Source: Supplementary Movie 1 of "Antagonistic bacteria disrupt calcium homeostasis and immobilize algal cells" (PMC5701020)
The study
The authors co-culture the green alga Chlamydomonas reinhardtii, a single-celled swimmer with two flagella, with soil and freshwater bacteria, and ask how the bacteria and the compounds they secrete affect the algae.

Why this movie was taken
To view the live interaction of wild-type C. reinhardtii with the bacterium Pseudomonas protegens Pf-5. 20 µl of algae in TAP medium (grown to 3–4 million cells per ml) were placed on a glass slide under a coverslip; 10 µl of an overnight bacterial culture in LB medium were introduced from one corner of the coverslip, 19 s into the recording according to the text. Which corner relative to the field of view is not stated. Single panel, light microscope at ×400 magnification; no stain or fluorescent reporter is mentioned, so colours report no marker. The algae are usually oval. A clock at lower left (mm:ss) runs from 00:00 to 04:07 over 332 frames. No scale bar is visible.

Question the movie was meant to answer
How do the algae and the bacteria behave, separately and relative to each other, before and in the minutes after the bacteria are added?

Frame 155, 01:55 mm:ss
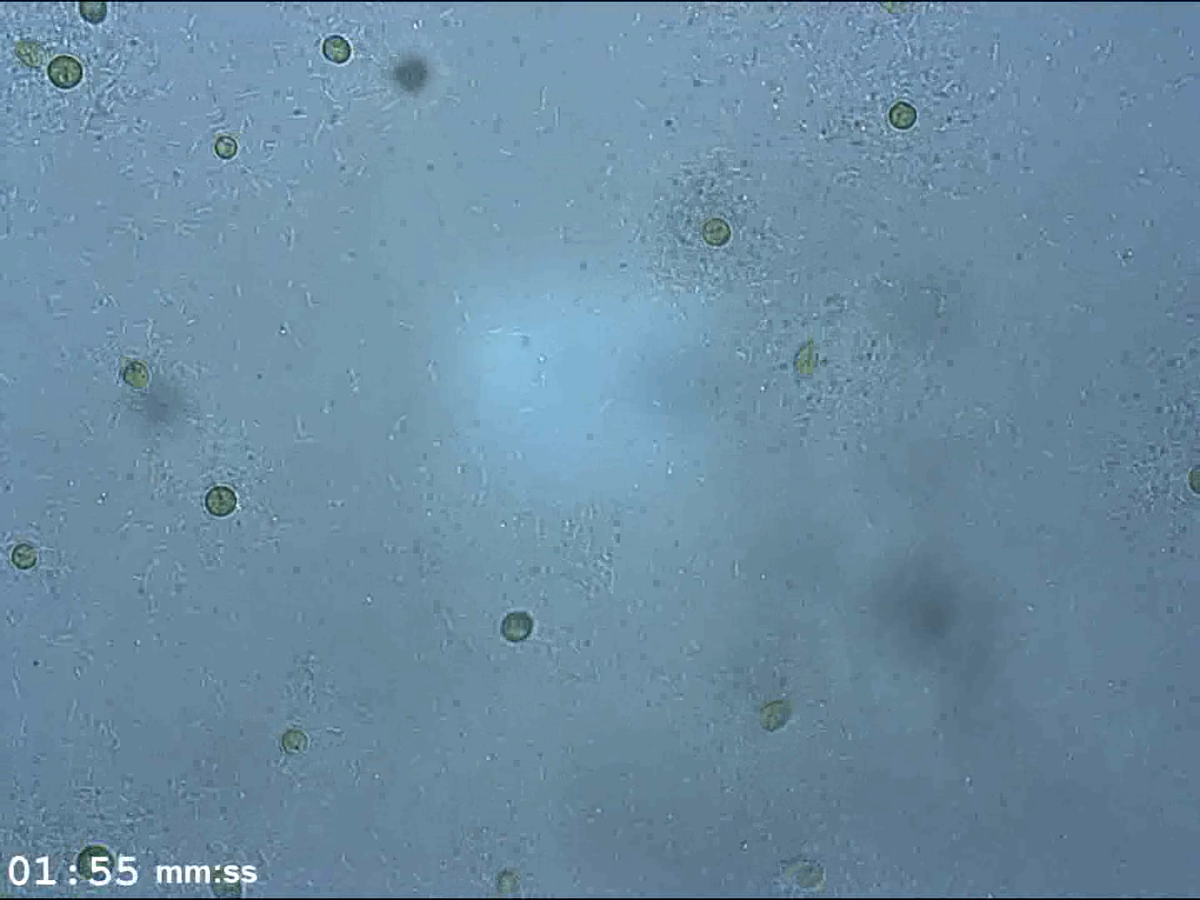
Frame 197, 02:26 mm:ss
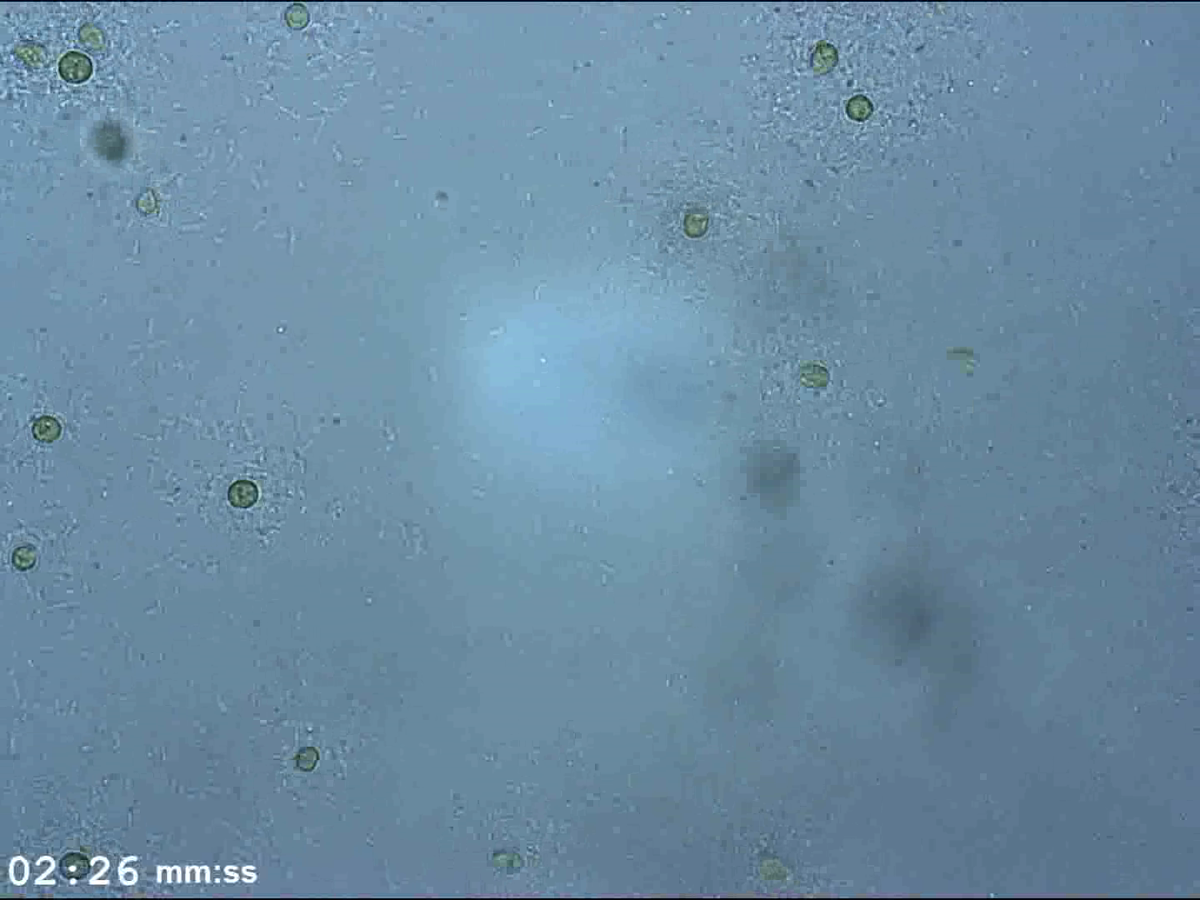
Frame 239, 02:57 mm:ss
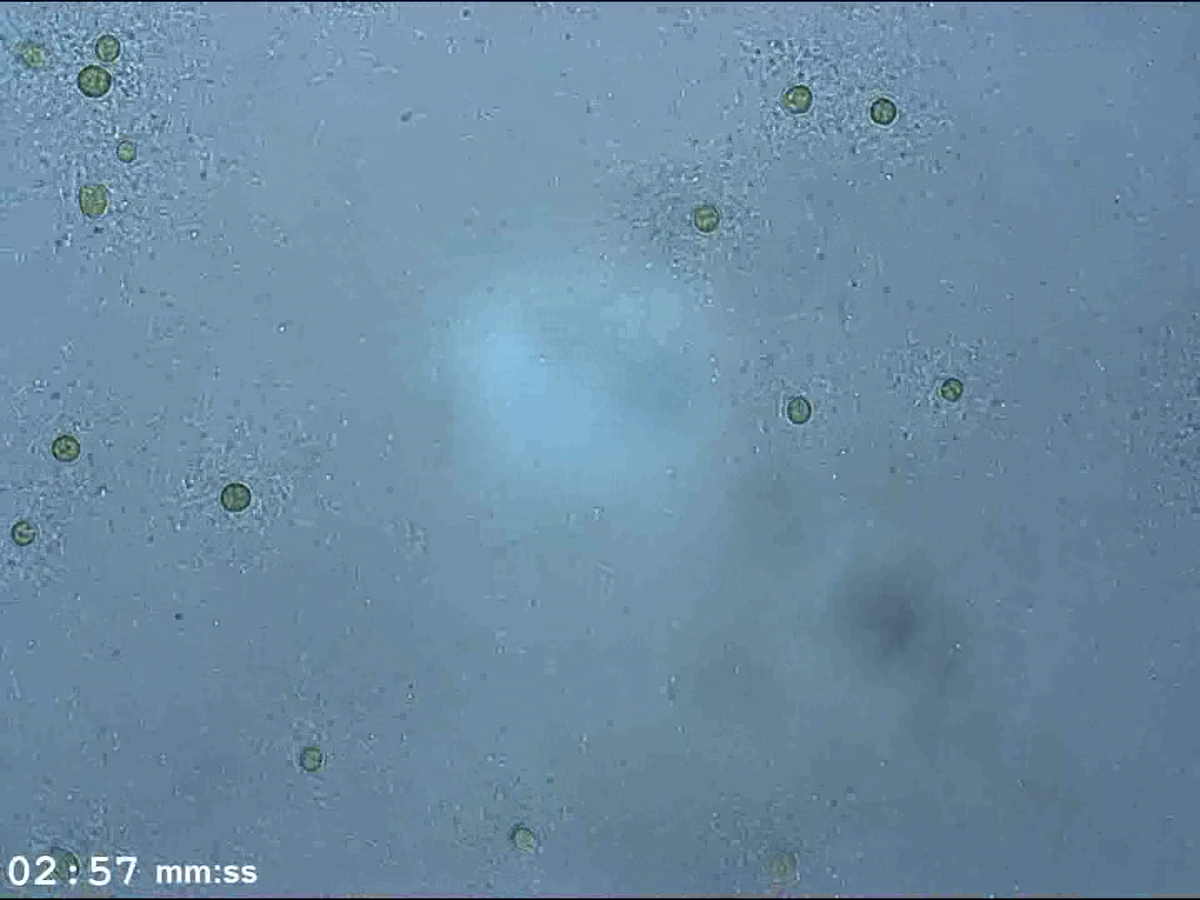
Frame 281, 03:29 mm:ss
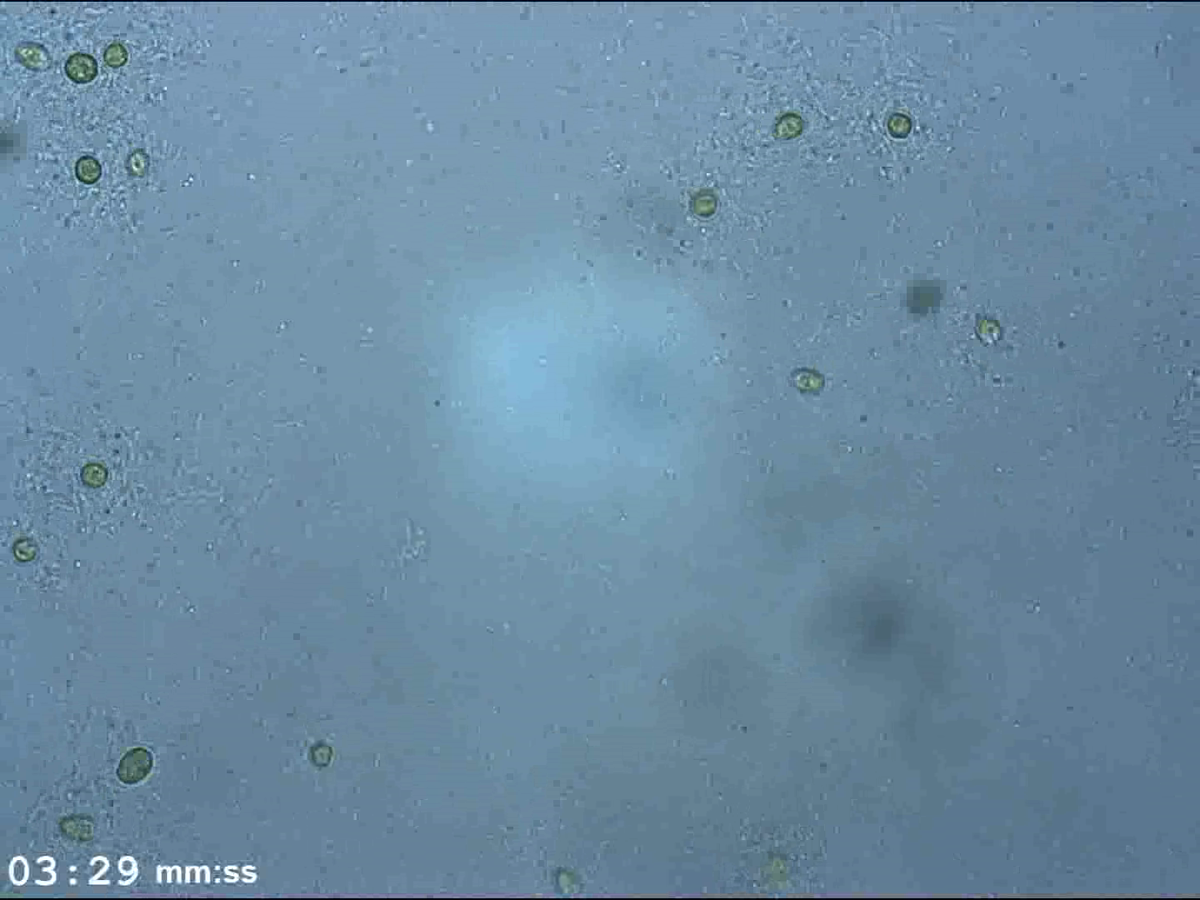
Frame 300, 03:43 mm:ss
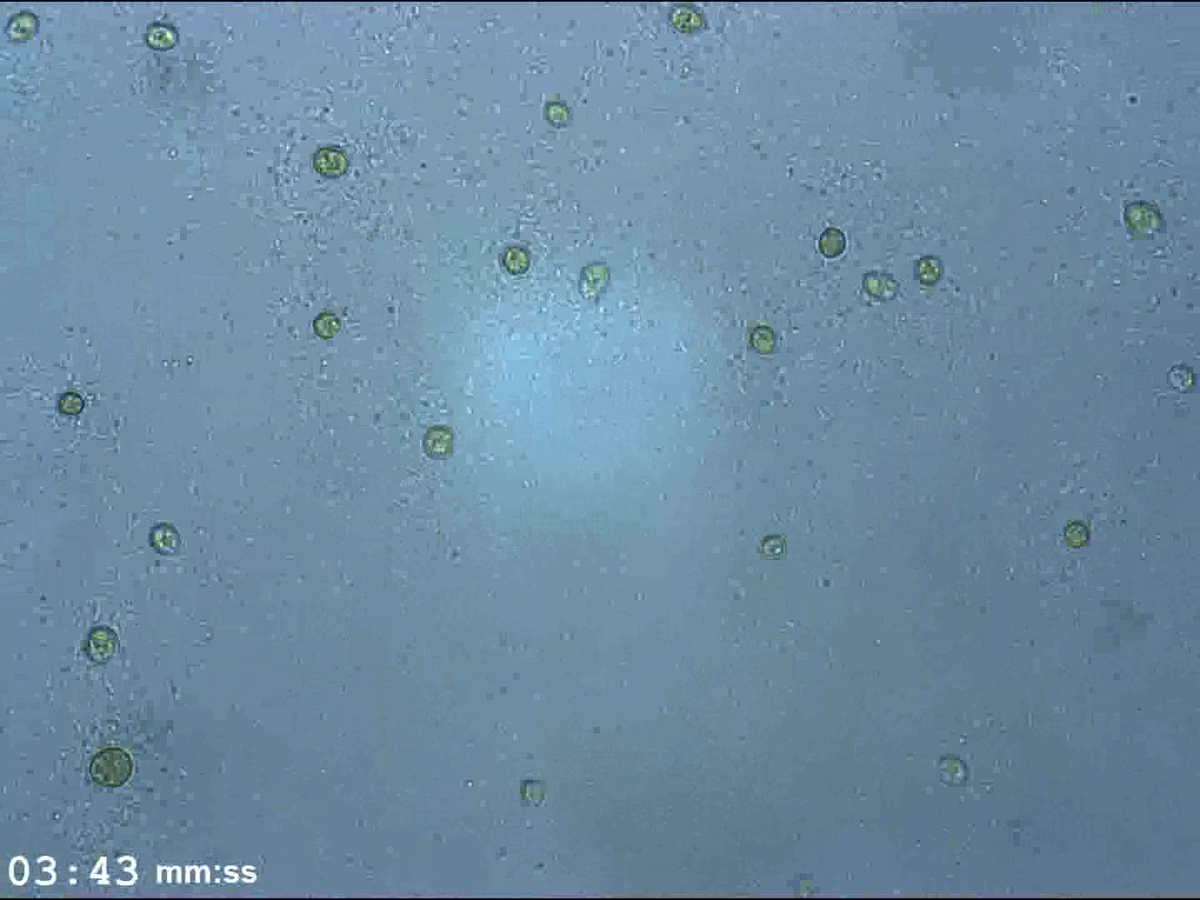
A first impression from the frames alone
Some stopped algae swim off again within minutes, too soon for regrown flagella. Three algae that stayed local for tens of seconds to about two minutes leave at several cell lengths per second while neighbours hold still; two had rods around them. Flagellar regrowth after shedding is known to take roughly an hour or more, so these cells almost certainly still had flagella. Inference: at least part of the arrest is a reversible stall, brief surface adhesion or a sub-threshold dose rather than shedding. Two mechanisms of arrest may coexist in one population.

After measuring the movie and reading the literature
Some surface-held algae later swim away
Of nine algae that rested for at least 20 seconds after bacteria arrived, one swam off again after about a minute and a half, and because an alga also rested briefly and swam away before any bacteria were added, ordinary sticking near the glass is the likeliest reason.

The tests that would settle the cause, a long bacteria-free film under the same coverslip and imaging of flagella, cannot be run on this material. What follows is a count of behaviour, with cause inferred.

After Pseudomonas protegens is added, the paper says the algae already appear immobilized within 1.5 minutes. Between two stage movements I counted algae that rested at least 20 seconds: 9, of which 8 stayed to the end and 1 swam off (2 of 13 with a looser limit). Lasting rest is therefore the rule.

The exception is convincing. A round alga ringed by rods was as still as its stillest neighbours for about 95 s. It then tipped, rocked and crawled for some 22 s and left at 2-3 diameters per second. It is seen in every frame until departure, its place is empty afterwards, and neighbours do not shift. A second swimmer appears as it leaves, so only its later path is uncertain. Of the other two named algae, one was nearly still, with jumps, and left; the other never stopped, moving 8-65 px per frame within a small area. A fourth, unlisted, was likewise local but wobbling. One swimmer did the reverse and settled.

Swimming implies flagella, and 95 s is too short for regrowth by established knowledge, so the alga that left had very probably not shed them. This says nothing about the eight that stayed.

Is the stall caused by bacteria? The only control is the 19 s before addition. There, one out-of-focus alga holds its place for about 5 s, shifts and leaves, and others linger or stay still. Holding and release thus need no bacteria, though this example is far shorter than 95 s. On the other side, the share of objects that hold place rises from 13-19% to 34-71% after addition, so bacteria may add to arrest; refocusing and stage moves confound that comparison. The paper's calcium rise with live bacteria comes only minutes later and is absent at 1:100, which makes an early calcium stall less likely without excluding it.

Other movies cannot decide: orfamide-treated algae stay put and controls move, but without bacteria, and my event search there missed the known case.

The source passages read do not mention departures. Later work says algae shielded by a helper bacterium can swim away and can attach by their cilia, and flagellar adhesion to surfaces is measured elsewhere. The likeliest reading is ordinary surface holding and release, with a modest caution: a still alga in this movie is not proof of a deflagellated one.

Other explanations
(1) Reversible stall caused by bacteria or a low toxin dose, about 12%. For: more residents after addition; calcium response is dose-dependent (Fig 4c). Against: holding and release already occur without bacteria; live bacteria raise population calcium only minutes after addition and not at 1:100 (Fig 4a). The ratio on the slide is unknown and calcium is not imaged, so this is not excluded.
(2) Hindrance or pushing by rods, about 7%. For: rods crowd B and C, and pushing could explain part of C's crawl. Against: A and D leave with few rods, ringed neighbours stay, departure is at swimming speed.
(3) Different swimmers passing over the place, about 3%. Against: C in every frame to 269, its place empty afterwards; likewise A, B, D.
(4) Flagella-less cells moved by flow or drift, about 2%. Against: neighbours hold at about 1 px/frame.
(5) Regrown flagella, about 1%: 95 s is too short (established knowledge).

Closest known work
Nearest opened: PMC11009677 (passages): with a helper bacterium that cleaves orfamide A, algae remain motile, 'can swim away from the antagonistic bacteria', and can use cilia to attach to surfaces. Differs: no helper here, and no single cell followed from rest to departure in the passages read.
PMC7759384 (passages): flagella-mediated adhesion of C. reinhardtii to surfaces, with detachment by pulling; same suspected mechanism, no bacteria.
PMC5701020 (source, opened): immobilization and deflagellation; departures not described.
PMC3679542 (abstract only): flagellar surface motility with transient adhesion. PMC7358129 (abstract only): TRP agonists make cells immotile with flagella detaching.
Left as new: only that 1 of 9 resting algae in this movie swims off from inside a ring of rods.

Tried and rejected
First segmentation returned nothing; rerun at half scale. Still-then-move search in other movies failed its positive control; 2 flagged events viewed were not swim-offs. Passing swimmers and drift rejected by frame-by-frame crops and still neighbours. Frame-difference peaks every 12 frames look like compression keyframes; one (frame 241) falls within a frame or so of C's first movement, but C had already moved at 240 and keeps moving, so it is not the cause. Stage moves (about frames 112, 286-298) limit tracking to 113-285, so rest before 113 is unmeasured. Literature searches found no direct match for stop-and-leave at surfaces.

